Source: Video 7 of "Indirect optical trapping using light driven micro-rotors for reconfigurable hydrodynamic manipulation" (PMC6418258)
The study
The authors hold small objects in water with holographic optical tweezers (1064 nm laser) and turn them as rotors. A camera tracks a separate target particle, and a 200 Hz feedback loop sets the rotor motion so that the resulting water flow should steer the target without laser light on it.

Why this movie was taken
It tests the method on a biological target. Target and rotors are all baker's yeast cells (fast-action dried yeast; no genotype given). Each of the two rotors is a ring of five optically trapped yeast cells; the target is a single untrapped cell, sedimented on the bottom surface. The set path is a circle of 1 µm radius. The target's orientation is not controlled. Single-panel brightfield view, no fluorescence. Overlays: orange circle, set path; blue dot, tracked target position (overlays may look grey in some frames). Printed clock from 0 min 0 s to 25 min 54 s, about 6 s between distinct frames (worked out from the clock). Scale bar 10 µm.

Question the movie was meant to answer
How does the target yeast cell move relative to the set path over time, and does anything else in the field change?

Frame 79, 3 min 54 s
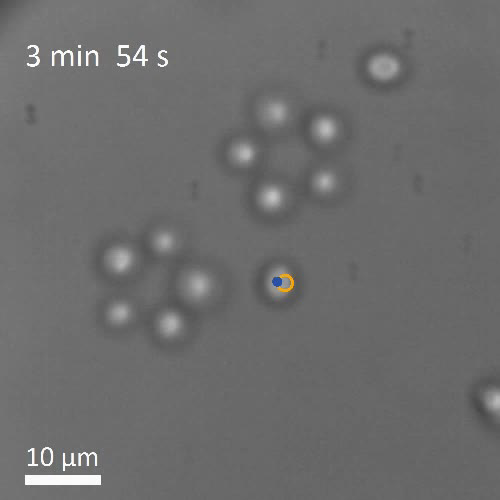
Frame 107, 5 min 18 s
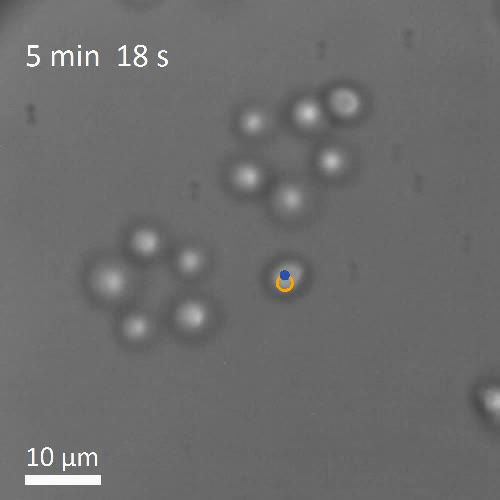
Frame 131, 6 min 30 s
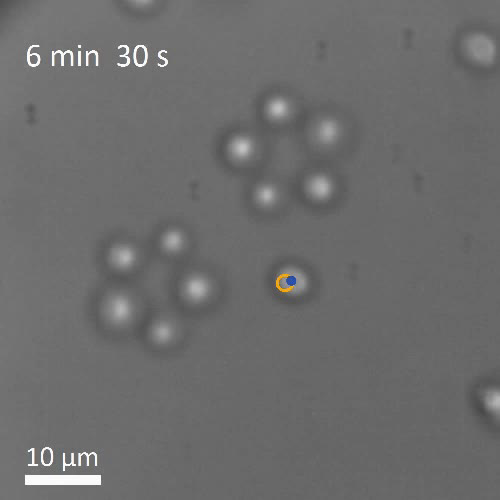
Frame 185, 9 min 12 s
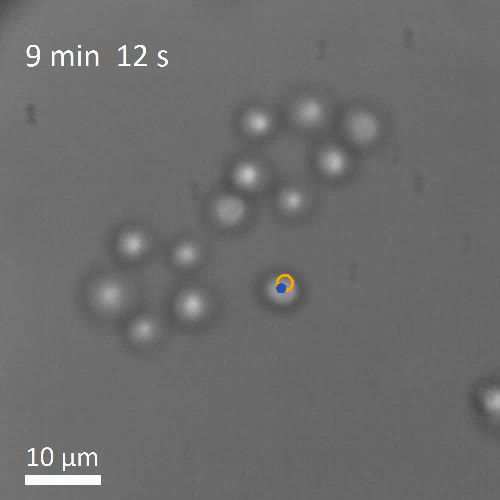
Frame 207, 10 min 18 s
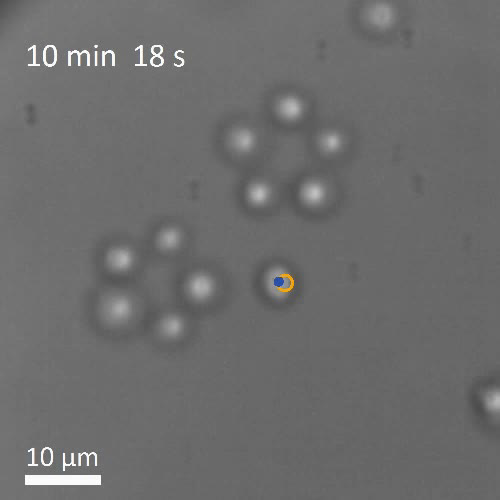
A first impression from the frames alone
The rings act as sinks: free yeast cells drift in from tens of micrometres away, speed up near the rim, then leave focus there. Seen: loose cells enter from several sides, move inward for minutes, speed up near a ring, skirt its rim and vanish beside it. No crowd builds up and each ring keeps five cells. Established: yeast cannot swim, and a ring turning in its own plane drives mainly circumferential flow, which alone does not collect particles. Inference: a second flow or force is present, such as laser-heating convection, thermophoresis or thermo-osmosis at the glass, or recirculation from rotors near a wall, with inflow near the bottom and vertical flow at the rings. The background does not mention this collection, and it could matter for long steering runs.

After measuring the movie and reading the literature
Loose yeast drawn to heated, spinning yeast rings
Loose yeast cells in this one movie creep in towards the laser-held yeast rings (12 of 12 tracked path pieces end nearer a ring), which the paper already reports and puts down to weak convection from laser heating.

The deciding tests for the cause, laser off, changed power, rings still, and tracers at several heights, are not in this movie and could not be run. What can be checked is the motion, and it is real. Yeast cannot swim, so cells that gather from several sides need a flow or a force.

I tracked loose cells outside the rings in Video 7. All 12 usable path pieces end nearer a ring, 9 clearly and 3 by only 1.0-1.5 µm, which diffusion could give. Pooled crossings of three radii are 17 inward and none outward, and 32 of 36 segments are inward. Cells from the top right move down, those from the bottom move up and those from the upper left move right and down, while a stuck cell moves less than a pixel, so uniform drift is not the cause. One cell at the right edge, seen by eye only, does not plainly move inward.

The claimed speed-up holds only in part. Median inward speed rises from about 0.03 µm/s at 27-31 µm from a ring centre to 0.155 at 19-21 µm, then falls to about 0.06 closer in. At the rim, where the tracker fails, cells are swept round the ring.

About ten cells reach a rim and are lost, by eye. Of six exits viewed frame by frame, three show a faint out-of-focus ring over a trapped cell, one shows a blur and two show no clear ring. A cell pulled on to an occupied trap and pushed along the beam would fit; the force and the upward direction are inferred.

The reader's leading idea, laser-heating convection, is the paper's own. The authors state that yeast absorb more infrared than synthetic rotors, and that they believe the heating causes a weak convection current that gradually draws in surrounding cells in Video 7, towards the rotors. They say it was not seen with synthetic rotors; the four such movies I opened have no loose particles in sampled frames and cannot test this. Video 8 has two late arrivals, too brief to measure. Fig. 4 shows no intruder plot.

The nearest other paper opened, PMC7644619, describes particles near glass moving to a heated spot, turning up and recirculating, at about 0.04 µm/s without an added absorber. The size agrees. Thermo-osmotic slip is not excluded.

Verdict: a real inflow, already in the source paper with the same proposed cause. Only the speeds and the halo at three exits are added, and they concern trapping physics more than biology.

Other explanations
1. Thermo-osmotic slip along warmed glass, or cells drifting to warmth: about 15%. For: gives inward motion near glass. Against: nothing specific; no measurement separates it from convection.
2. Mean flow from ring rotation: about 5%. For: rotors are running, and loose cells are swept round rims. Against: slow in-plane rotation gives mainly circumferential flow (established knowledge). No movie with rings still was available to test it.
3. Optical attraction by traps, ghost or zero order: about 4% for far inflow, as gradient forces act over a few µm; likely at final capture. The setup does produce ghost orders.
4. Stage drift, tilt or bulk flow: about 1%. Against: opposite directions and the stuck cell.
5. Selection or tracking artefact: unlikely for inflow, which is visible by eye. Cells leaving high above focus would be missed, so net collection is not shown.

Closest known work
PMC6418258 (opened): the source; same movie, same inflow, same proposed cause; no numbers or exit route in what I read.
PMC7644619 (opened, passages): nearest other paper; some particles near the substrate move to a laser-heated spot, turn up, move off, sink and repeat; 0.04 µm/s without absorber. Differs: 808 nm, carbon nanotubes, beads and Jurkat cells, no rotating traps.
PMC5700206 (opened, passages): size of trap heating, cooling by the coverslip; no yeast rings.
PMC8813924 (not opened; abstract): thermo-osmotic trapping at gold.
PMC5712812 (not opened; abstract): 1064 nm trapping stress in yeast.
Left as new: only the speeds and the halo at 3 exits.

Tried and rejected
Uniform drift (opposite directions, stuck cell fixed). Bead movies as negative controls (no loose tracers in sampled frames). A rate from Video 8 (cells clipped by edge and clock). Steady speed-up right to the rim (radial speed falls inside 19 µm). Halo at every exit (absent in 2 of 6). Whether a newcomer replaces a resident could not be told. No power-law fit was tried. Searches on occupied-trap ejection found nothing closer.

